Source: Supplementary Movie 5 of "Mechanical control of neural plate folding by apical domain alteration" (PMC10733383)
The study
The authors examine the apical (outer) surfaces of superficial cells in Xenopus laevis embryos during neural plate folding, using fixed embryos, vertex models and live imaging. Gastrula ectoderm serves as a simpler tissue in which they express Lmo7, a myosin II-interacting protein, and follow the size of each cell's apical surface.

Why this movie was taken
It is the mosaic condition, to be compared with ectoderm expressing Lmo7 uniformly as a sheet. RNAs for 3xGFP-ZO1 (100 pg) and Flag-Lmo7 (100 pg) were injected together into one animal blastomere (4-cell stage in the movie legend, 16-cell in the figure legend). GFP-ZO1 (white) outlines the cells that received the RNA; Flag-Lmo7 itself is not visible. Unlabelled neighbours appear dark. Single panel, animal view, imaging from stage 11, Zeiss LSM880 confocal, one image every 6 min for 1 h 54 min; the printed clock is hours:minutes. No scale bar is shown.

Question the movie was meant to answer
How do the apical outlines of Lmo7-expressing cells behave over time when expression is mosaic, in cells that are isolated and in cells that touch other labelled cells?

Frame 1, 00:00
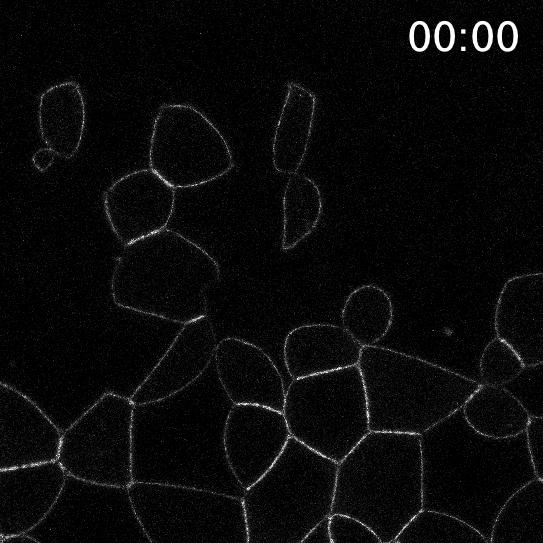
The superficial ectoderm of the gastrula is a one-cell-thick epithelial lid, its cells sealed by apical junctions where ZO1 links tight-junction proteins to a circumferential actomyosin belt. Each apical surface is set by a balance: its own belt and medial cortex pull inward, while neighbours pull back through shared junctions. Lmo7 binds myosin II, so extra Lmo7 probably strengthens that belt. The mosaic asks whether a cell with more Lmo7 shrinks when its neighbours are ordinary and can yield, and whether it behaves differently when its neighbours pull equally hard.

At the start, GFP-ZO1 forms continuous rings, so junctions appear largely intact. The descendants of the injected blastomere have scattered at the clone's edge into pairs and a short chain among unlabelled cells, and lie in a broader connected patch elsewhere. Borders between two labelled cells are brighter, as expected when both supply GFP-ZO1, and mostly straight, suggesting balanced forces. Many borders with unlabelled cells bow outward, which fits a tensed ring around a pressurised apex, though softer neighbours could also explain it. Apical areas already vary widely, including one tiny profile beside a larger cell; a single frame cannot say whether this reflects earlier constriction, division or initial size.

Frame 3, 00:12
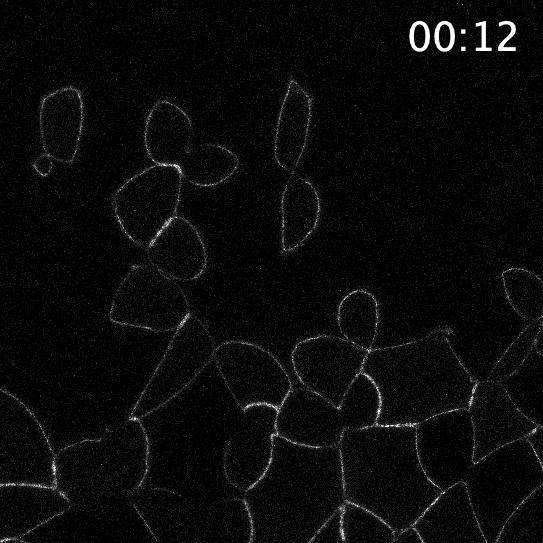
Cell division dominates this interval, so most of the fall in apical area per cell cannot be credited to Lmo7. In the chain, the largest lower cell pinches in two by 00:06, and the top cell enlarges slightly before splitting by 00:12. In the patch, a polygonal cell also divides, its neighbour's junction drawn into a sharp V at the cleavage plane. That is what a contractile actomyosin ring pulling on attached neighbours should produce. The gap in the lower chain cell's outline at 00:00 was therefore probably an early furrow, not merely weak signal.

Unlabelled cells probably divide too. On the patch's far side, corners of two labelled cells are drawn toward each other across an unlabelled gap and almost meet by 00:12, the shape an unseen furrow would give. The broad triangular cell's free border is likewise drawn out to a sharp corner with inward-curving flanks while its area barely changes, which fits a pull from unlabelled neighbours better than mitotic rounding.

Among cells not dividing, the tiny profile's partner and the lower cell of the other isolated pair nearly hold their areas, the upper cell of that pair loses about an eighth, and the rounded patch-edge cell about a fifth. Any Lmo7-driven shrinkage is thus slow or uneven so far, and must be judged within cells between divisions.

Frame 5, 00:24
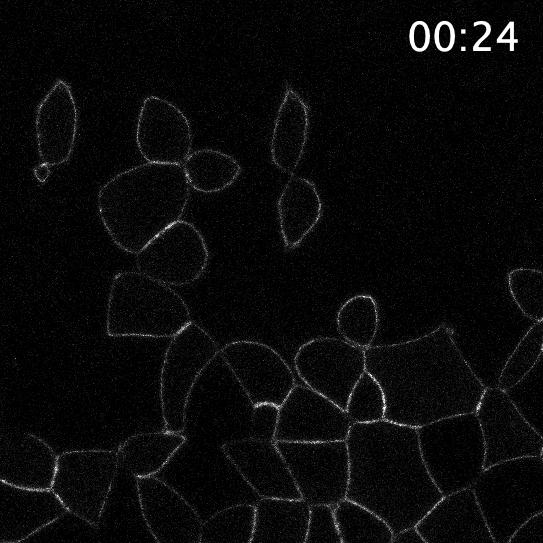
Division still reshapes most of the clone, but one small apex now shrinks without dividing. In the lower patch, the broad cell touching the chain pinches in two by 00:18, and its daughters have separate outlines by 00:24. A rounded cell in the patch and the cell beside it also divide. The chain's narrow triangular cell becomes a crescent as its anchored tip shifts with the dividing neighbour, so remodelling at a shared junction probably deforms a cell passively. On the patch's far side, the two drawn-out labelled corners meet at a point by 00:18, as if an unlabelled cell had finished cleaving between them.

Between divisions, behaviour diverges. The tiny profile in the isolated pair shrinks further, and its partner tapers with little loss of area. The rounded cell at the patch edge loses about a seventh. These changes fit gradual apical constriction, though Lmo7's role cannot be tested here. In the chain, however, the two middle cells enlarge. The upper gains about half its area, so preparation for mitosis is plausible, as is stretching by contractile neighbours; a division next would support the first. The lower was born only at 00:06 and gains about a quarter, its sister about a tenth, so they are probably spreading again after cytokinesis. Labelled contact alone does not predict shrinkage so far.

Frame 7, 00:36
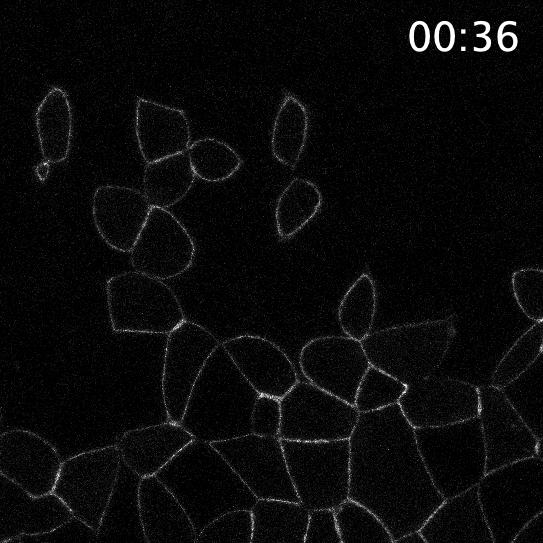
Division again causes the largest change, but the isolated cells keep shrinking without it. The upper of the two enlarging chain cells splits by 00:30, supporting preparation for mitosis over stretching by neighbours; its daughters meet at only a narrow contact. The lower, itself a recent daughter, stops enlarging and holds its area, as expected once it has spread after cytokinesis. In the patch, the broad cell beside the rounded one stays undivided to 00:30, then furrows by 00:36. Its small triangular neighbour is drawn to a sharp point at the furrow and widens, so that cell's gain is probably passive. In the lower patch, the tips of two labelled cells converge across an unlabelled gap by 00:30, so an unlabelled cell has probably divided there too.

In the isolated pairs, the larger cell beside the tiny profile narrows and shortens, losing about a fifth, and both cells of the other pair lose about a sixth until their shared point contact opens. This fits slow apical constriction against yielding neighbours, though Lmo7's contribution remains untested. The rounded patch-edge cell instead lengthens into a point and slightly regains area, so its earlier shortening is weak evidence for constriction; an unlabelled neighbour may be pulling that tip.

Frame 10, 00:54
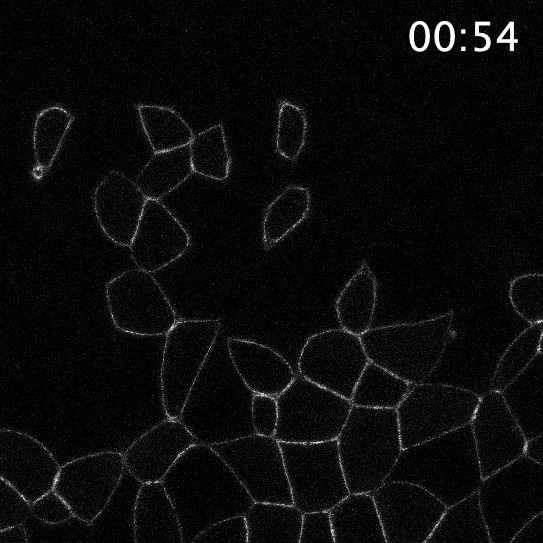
Apical shrinkage now extends to labelled cells that touch each other, and no chain cell divides to account for it. The isolated cells keep contracting: the tiny apex is nearly a dot, its partner shortens into a wedge, and in the other pair the upper cell loses over a quarter but the lower only a little, as the gap between them widens. In the chain, the top cell loses about a third of its area, the one below narrows modestly, and the two lowest lose about a tenth each, so labelled contact does not prevent shrinkage. Relaxation after division could contribute, and Lmo7's share remains untested.

The chain's side cell changes from a rounded lemon to a cornered shape with straight edges but keeps its area. Pull from unseen junctions between unlabelled neighbours, or loss of mitotic rounding, could do this.

Division continues in the patch. The large central cell splits by 00:42, its daughters keeping only a narrow contact as an unlabelled neighbour reaches toward the furrow, and a cell in the row beyond the chain's base cuts off a small daughter by 00:48. The triangular cell's sharp tip blunts after the adjacent division, supporting transient pull by the ring. The crescent cell also loses its point contact with its patch neighbour.

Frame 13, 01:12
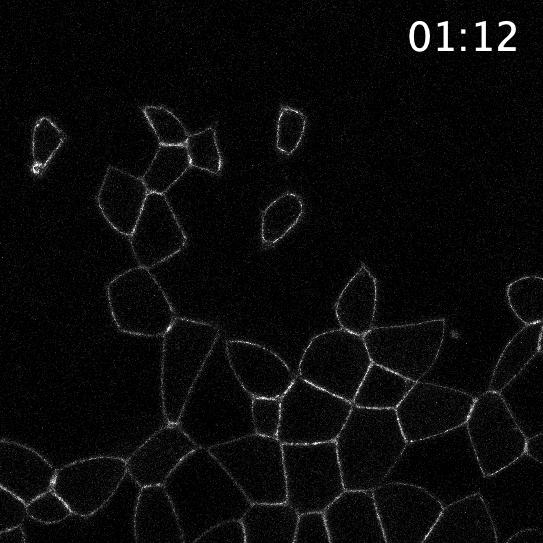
No labelled cell furrows in this interval, so the shrinkage is apical contraction within single cells. The upper chain contracts strongly: the top cell collapses into a narrow sickle, losing over a third of its area, its corner-shaped side neighbour loses about a third, and the cell below about a fifth. Their shared border shortens and its ZO1 brightens, as expected if junction material is concentrated while the belt tightens. The isolated cells also keep contracting: the dot's partner loses about a third and becomes a small wedge, while each of the other pair loses about a fifth.

Contact between labelled cells thus still permits shrinkage, but the patch interior and the two lowest chain cells barely change. Balanced pulling among contractile cells probably explains the patch, although different Lmo7 doses or cell-cycle stages could too. The upper daughters may also still be relaxing after mitosis. Two patch-edge cells facing unlabelled neighbours, including the broad triangular one, lose about an eighth to a seventh, perhaps as their own belts pull in.

At the patch's far side, two labelled cells lose their point contact by 01:06. That contact formed when an unlabelled cell probably cleaved between them, so its daughters may now be meeting through the gap.

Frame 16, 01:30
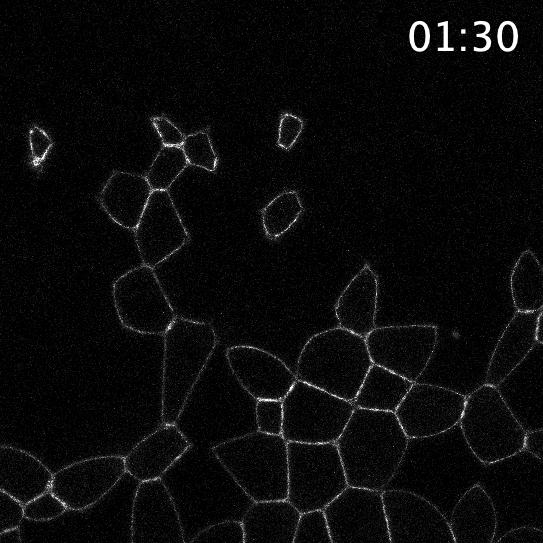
Apical contraction stays concentrated in the isolated cells and the chain's free end, with no clear furrow in any labelled cell. The dot's partner and the chain's top cell shrink steadily frame by frame, each losing about half its area in this interval. The upper cell of the other pair shortens clearly. Its lower partner loses less and becomes angular, so isolation alone does not set the rate. ZO1 brightens around the smallest apices, as expected if junctional material concentrates on a shortening perimeter. The top cell separated from its sister over an hour ago, which weakens post-mitotic relaxation as the explanation.

The central patch largely holds its area and the lower chain cells lose about a tenth at most, still fitting balanced pulling, though dose differences remain possible. At the patch's edge, the tips of two labelled cells part by 01:18 and retract. One of these cells loses about a seventh of its area, as if its belt is tightening, but the other keeps its area, so unlabelled cells rejoining through the gap could explain the retraction too.

One cell at the field's edge elongates abruptly after 01:24. That is too fast for the gradual contraction, so mitosis or a dividing unlabelled neighbour's pull is likelier.

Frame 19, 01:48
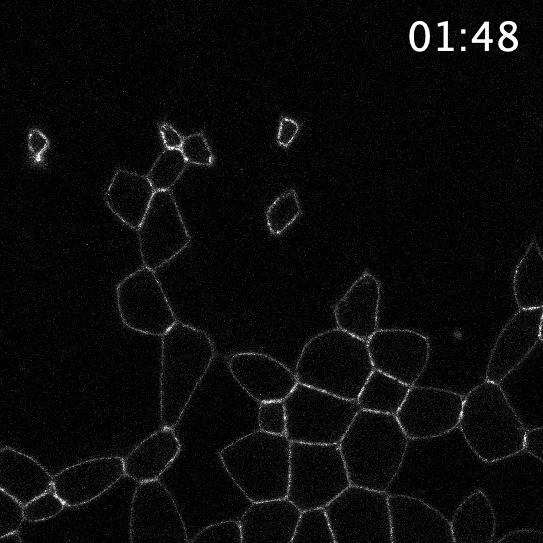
Apical contraction continues without any clear furrow, and it is still strongest where labelled cells mostly border unlabelled ones. The dot's partner becomes a small bright ring, and the chain's top cell shrinks to a sliver while its side neighbour loses about a quarter of its area. In the other isolated pair, the upper cell loses nearly two-fifths and the lower over a quarter, ending as a small diamond, so the slower cell has now speeded up. The chain's side branch and its lowest cell each lose under a tenth, and the cell between them does not change.

In the patch, most interior cells hold their areas while several edge cells retract free corners: the broad triangular cell's corner rounds and pulls inward, and the outer tip of the cell at the chain's base withdraws, each with a loss of about an eighth. Belts winning against yielding neighbours could explain this, as could weaker pull from unlabelled junctions. The contrast with the interior favours balanced pulling, though Lmo7 dose remains unknown.

The elongating cell at the field's edge now tapers to a point without furrowing, making a neighbour's pull likelier than mitosis.

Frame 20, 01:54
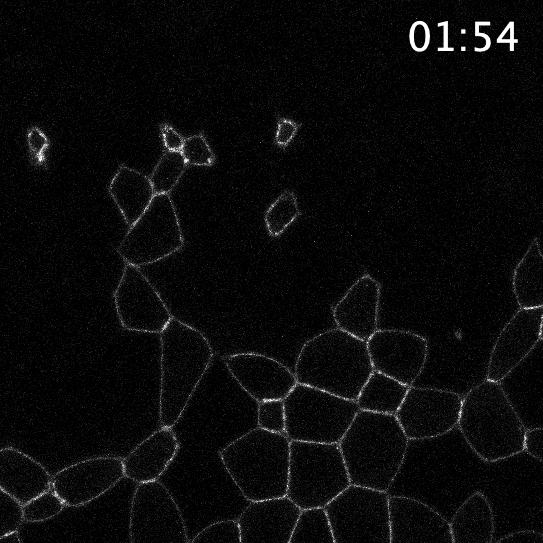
An unlabelled neighbour now probably deforms the middle of the chain by pulling on it. Within six minutes the junction between two lower chain cells shifts sideways. The upper of these cells gains a new corner on that side and a little area, while the lower one tapers and loses about a tenth. The side-branch cell above also narrows, losing about an eighth, as its tip moves the same way. This is far faster than the gradual contraction and resembles the V drawn out beside earlier furrows, so a dividing unlabelled cell is likely, though its own contraction could do the same. The lower cell's loss in this step is therefore weak evidence for Lmo7, although it had been shrinking slowly since 00:24. Where the crescent cell lost its patch neighbour earlier, both cells' corners now sharpen toward each other, so unlabelled cells are probably pulling there too.

The isolated apices and the chain's top cell stay small and ZO1-bright, with little further change, and the patch interior holds its area. Over the movie, sustained shrinkage favours cells with mostly unlabelled borders, fitting contraction against yielding neighbours, but contact with labelled cells does not prevent it. Lmo7's share needs a GFP-ZO1-only clone.

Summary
Each superficial cell's apical area reflects a contest between its own actomyosin belt, coupled to ZO1 junctions, and the resistance of its neighbours. Two processes shaped this clone. From 00:00 to about 00:48, division dominated: several chain and patch cells furrowed, and probably some unlabelled cells too, cutting area per cell and drawing neighbours into points. Even then, the isolated cells were shrinking without dividing. From about 00:54, with no clear labelled furrows, slow contraction became the main change. By 01:54 the isolated tiny apex was a bright dot, its partner and the upper cell of the other pair kept about a tenth of their starting areas, and the lower partner about two-fifths. The chain's top cell also fell to about a tenth of its area after birth, and its side neighbour to about two-fifths. Lower chain cells shrank more slowly, two of them by about a third and one by about a sixth between their post-division peaks and 01:48, before an unlabelled neighbour probably deformed them. The patch interior largely held its area. This pattern fits contraction winning where neighbours yield and being balanced where neighbours pull equally, though tension was never measured.

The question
The movie answers this partly. Isolated labelled cells progressively reduce their apical outlines, at different rates (compare 00:00, 00:54, 01:30 and 01:54). Cells touching other labelled cells behave variably: those at the chain's upper end contract strongly, lower chain cells and some patch-edge cells lose up to about two-fifths, and most patch-interior cells keep or gain area. Labelled contact therefore does not prevent shrinkage; having mostly unlabelled borders predicts it better, but imperfectly, since the rounded patch-edge cell ends only a tenth smaller. The companion sheet movie, with uniform Lmo7, supports this: from 00:42 to 01:42 its typical undivided cell keeps or slightly gains area and only a few shrink strongly, whereas here three of the four larger apices at the free ends fall to about a fifth (the lower cell of the pair to about three-fifths). Similarly, ectoderm cells expressing constitutively active Mrtf changed shape more readily beside wild-type neighbours (PMC12448316). The movie cannot attribute the shrinkage to Lmo7: there is no mosaic GFP-ZO1-only clone, Lmo7 dose is unseen, and borders between unlabelled cells are dark.

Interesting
First, labelled divisions cluster before about 00:48 and then stop for over an hour. The uniform sheet shows much the same lull, its cell number rising to about 00:36 and not afterwards, so the timing is not peculiar to the mosaic. Shared cell-cycle timing at this stage is probable; any link to contraction is speculative. Nuclear labelling and cell-cycle arrest, in Lmo7 and control clones, would test it.

Second, GFP-ZO1 brightens about 2.5-fold per length of outline around the smallest apices, while their perimeters fall to about a third and total ring signal does not rise overall. That favours concentration of existing junctional protein over net recruitment by tension, although turnover is unseen. FRAP, with and without myosin inhibition, could test this.

Third, labelled contacts are not permanent. One isolated pair touch at a point at 00:24 but are apart by 00:36, and then contract unequally; point contacts within the patch also open at different times. Unlabelled cells presumably fill these gaps. Some of the patch contacts probably arose when unlabelled cells cleaved, so their opening may be sisters rejoining, while in the isolated pair contraction may promote neighbour exchange. The separations are clear, the explanations tentative. Tagged Lmo7, a second label marking all membranes, and laser ablation of junctions would test them.

